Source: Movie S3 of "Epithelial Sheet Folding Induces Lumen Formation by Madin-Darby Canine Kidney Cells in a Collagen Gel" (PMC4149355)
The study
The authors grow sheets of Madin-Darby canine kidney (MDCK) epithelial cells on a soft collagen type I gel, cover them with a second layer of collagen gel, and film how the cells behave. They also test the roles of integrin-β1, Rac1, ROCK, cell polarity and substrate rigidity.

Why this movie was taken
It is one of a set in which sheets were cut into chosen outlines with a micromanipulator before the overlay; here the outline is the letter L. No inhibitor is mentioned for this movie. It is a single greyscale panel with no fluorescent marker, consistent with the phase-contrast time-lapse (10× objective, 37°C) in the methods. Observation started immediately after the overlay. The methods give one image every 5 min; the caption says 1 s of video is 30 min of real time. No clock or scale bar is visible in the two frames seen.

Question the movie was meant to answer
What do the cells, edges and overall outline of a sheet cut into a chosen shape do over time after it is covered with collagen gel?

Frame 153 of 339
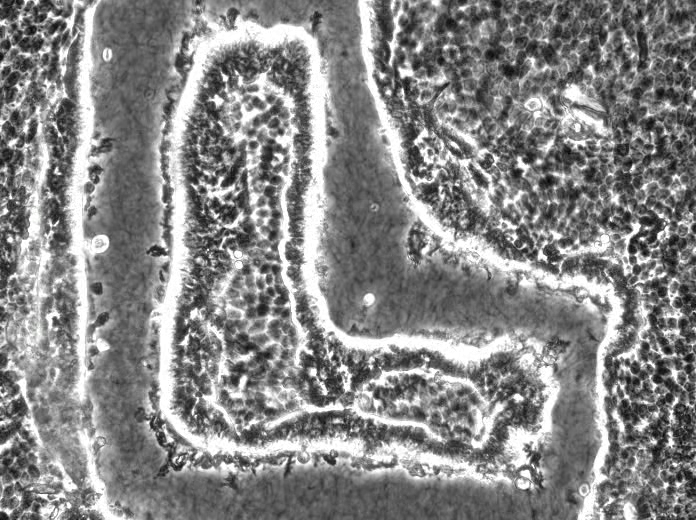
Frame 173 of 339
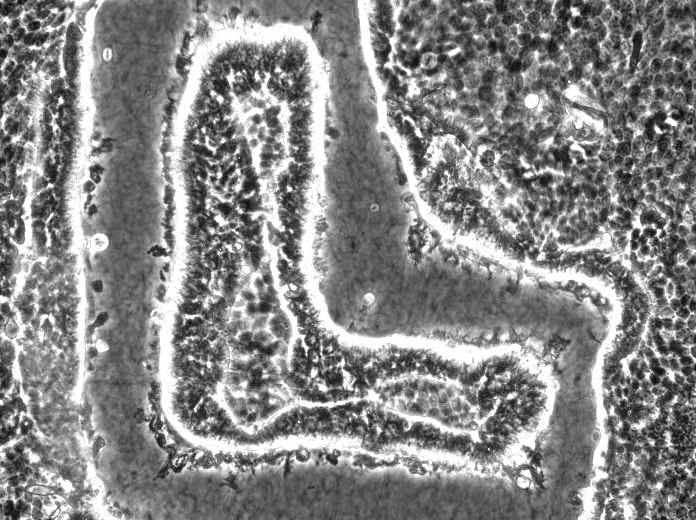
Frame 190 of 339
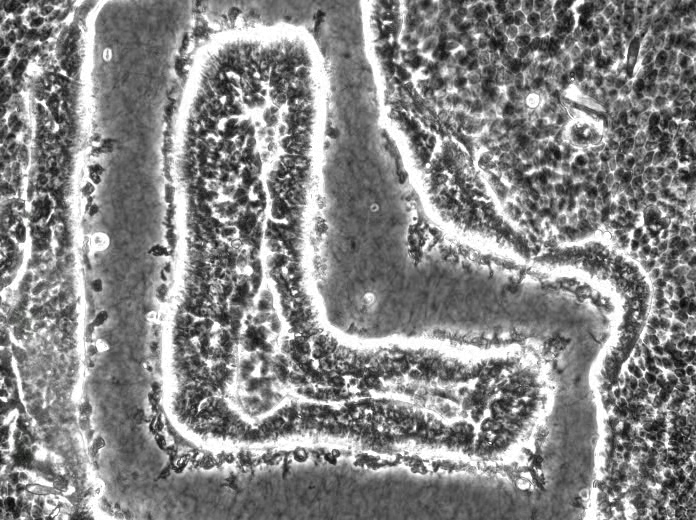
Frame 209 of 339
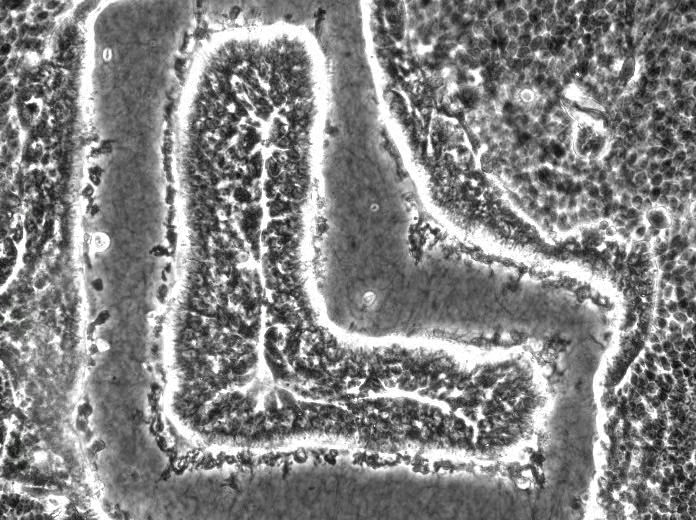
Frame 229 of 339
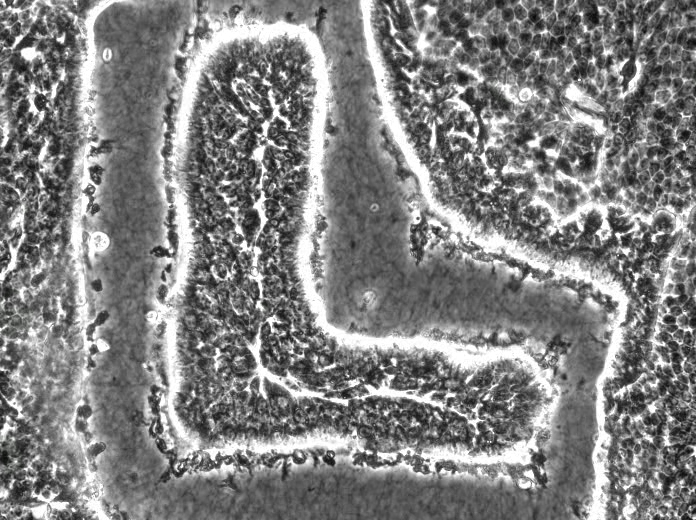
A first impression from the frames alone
The older seam heals last: time since contact does not predict sealing. The tongue abuts the sole's flap at about frames 145-153, before the arm flaps meet at about frame 173. Yet the mid-arm seam largely disappears between about frames 232 and 252, while traces of the heel-to-foot seam remain in frames 319-339. Local state must therefore matter more than contact age. Possible causes are residual tension from the concave corner pulling the seam apart, unequal cell elongation in the two flaps, or trapped material or fluid beneath it. This tests whether joining is limited by mechanics rather than by junction assembly time.

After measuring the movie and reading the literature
Bright join line fades last in L's foot
In one cell sheet cut into an L that rolled over on itself, the bright line where its edges meet stayed visible about 1.5 hours longer in the foot than in the upright arm, although part of the foot line formed first; the image cannot show whether either join is sealed.

Limits first: this is one L-shaped sheet, sealing and force are not recorded, and the one other sheet that could be tested (the E) gives the opposite order.

After the gel overlay, the rim of the sheet turns inward over its own upper surface until opposing edges meet as a bright line. The first reader noticed that the line beside the inner-corner tongue forms early yet fades last.

The pixels bear this out. The file holds 143 distinct images, about 11.8 h. By kymograph the tongue meets the lower flap at 4.0-4.8 h and the mid-arm lines meet at 5.7-6.2 h. Half-fade of the tracked line comes at a median of 9.0 h in the arm and 10.5 h in the foot, and 10 of 11 foot positions outlast the arm median (11 and 9 of 11 at other thresholds). Drift and focus do not explain it.

The inference is weaker. Arm and foot have equal median contact times, and foot positions with arm-like contact times also mostly linger, so the effect belongs to the foot rather than to the older patch. The pairwise rule 'older fades later' holds in 47, 34 or 36 of 50 pairs depending on threshold. The arm's contact time is itself doubtful: Fig. S2 outlines part of the upper arm as open at 8 h, coarse enclosed cells persist there to about frame 225-232, and the arm was still narrowing at frames 209-225. In the E sheet, later-meeting seams generally fade later (rho +0.57), and seams beside concave corners go early.

My preferred reading is that the line goes as each region of the roof finishes closing and loses contrast. Off-seam contrast falls at 7.5-8.0 h in the arm, 8.5 h in the heel and 9.1 h in the foot. Against it, contrast does not predict fade point by point, the heel end of the line persists after heel contrast has fallen, and arm contrast ends higher than foot contrast. Flattening is shown by the paper in other sheets, not here. Some stretch across the foot occurs at frames 252-290, but it is largest at the toe and follows loss of the arm line. Late remnants are thin, cell-length streaks that could be grooves, long borders or trapped material.

The paper shows the residual foot line at 12 h without comment in the passages read. In fly dorsal closure, seams are removed by junction remodelling after contact. This is a real but small observation, and the cause is open.

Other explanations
1. Residual tension from the concave corner (0.15; no force or recoil measured). For: at frames 252-290 tissue widened across the line by +2.2 %/h median at the tongue and +5.1 at the toe, against +0.6 in the arm. Against: stretch is strongest at the toe, away from the corner, and comes after the arm line faded; tongue strain was slightly negative at 225-252; the line thins rather than opens. In the E, seams beside concave corners (spine; bottom limb x=300-330) faded early.
2. Trapped cells, fluid or debris (0.15; no marker). For: blobs on E limb lines outlast the lines; beads on the L arm line at 252. Against: the foot remnant is thin, branching and follows cell borders.
3. Groove or elongated cell borders left after fusion (0.15). For: remnants at frames 310-339 are a few thin, cell-length streaks. Phase contrast cannot exclude it.
4. Junction assembly timed by contact (0.05 in the L). L: no relation between contact and fade (rho -0.05, 0.13 and 0.01 at three thresholds). E: positive relation (+0.57), so contact age cannot be dismissed in general.
5. Focus, drift or duplicate-frame artefact (under 0.05).

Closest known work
Nearest opened: PMC6469929 (passages), Drosophila dorsal closure. Edges meet in straight contacts that remodel to an interlocking pattern and obliterate the midline seam about 15 min after fusion, depending on tension and Bazooka. Same: a visible seam outlives first contact and is lost by local change. Differs: embryo, junction markers, minutes not hours.
PMC9276766 (passages opened): colliding MDCK sheets; boundary motion depends on density, and fused tissues need time to act as one. Differs: flat sheets, no folding, no fading phase line.
PMC4510701 and PMC4309897 (abstracts only): gap geometry and cable tension affect closure, not seam fading.
Left as new: only that, in one folded L sheet, the phase line lasts longer in the foot than in the arm. None of my 6 searches returned a paper on this.

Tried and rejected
Local texture loss as a point-by-point predictor of fade failed (rho -0.07); only the regional order agrees. 'Older fades later' as a pairwise rule is threshold-dependent (47, 34 and 36 of 50 pairs). Opening of the tongue by pulling was not seen before the arm faded. The reader's arm contact at frame 173 is kept only as merging of lines, because Fig. S2 draws part of the upper arm as open at 8 h. O and V were opened but give no testable seam pair. One ridge script failed and was rerun.

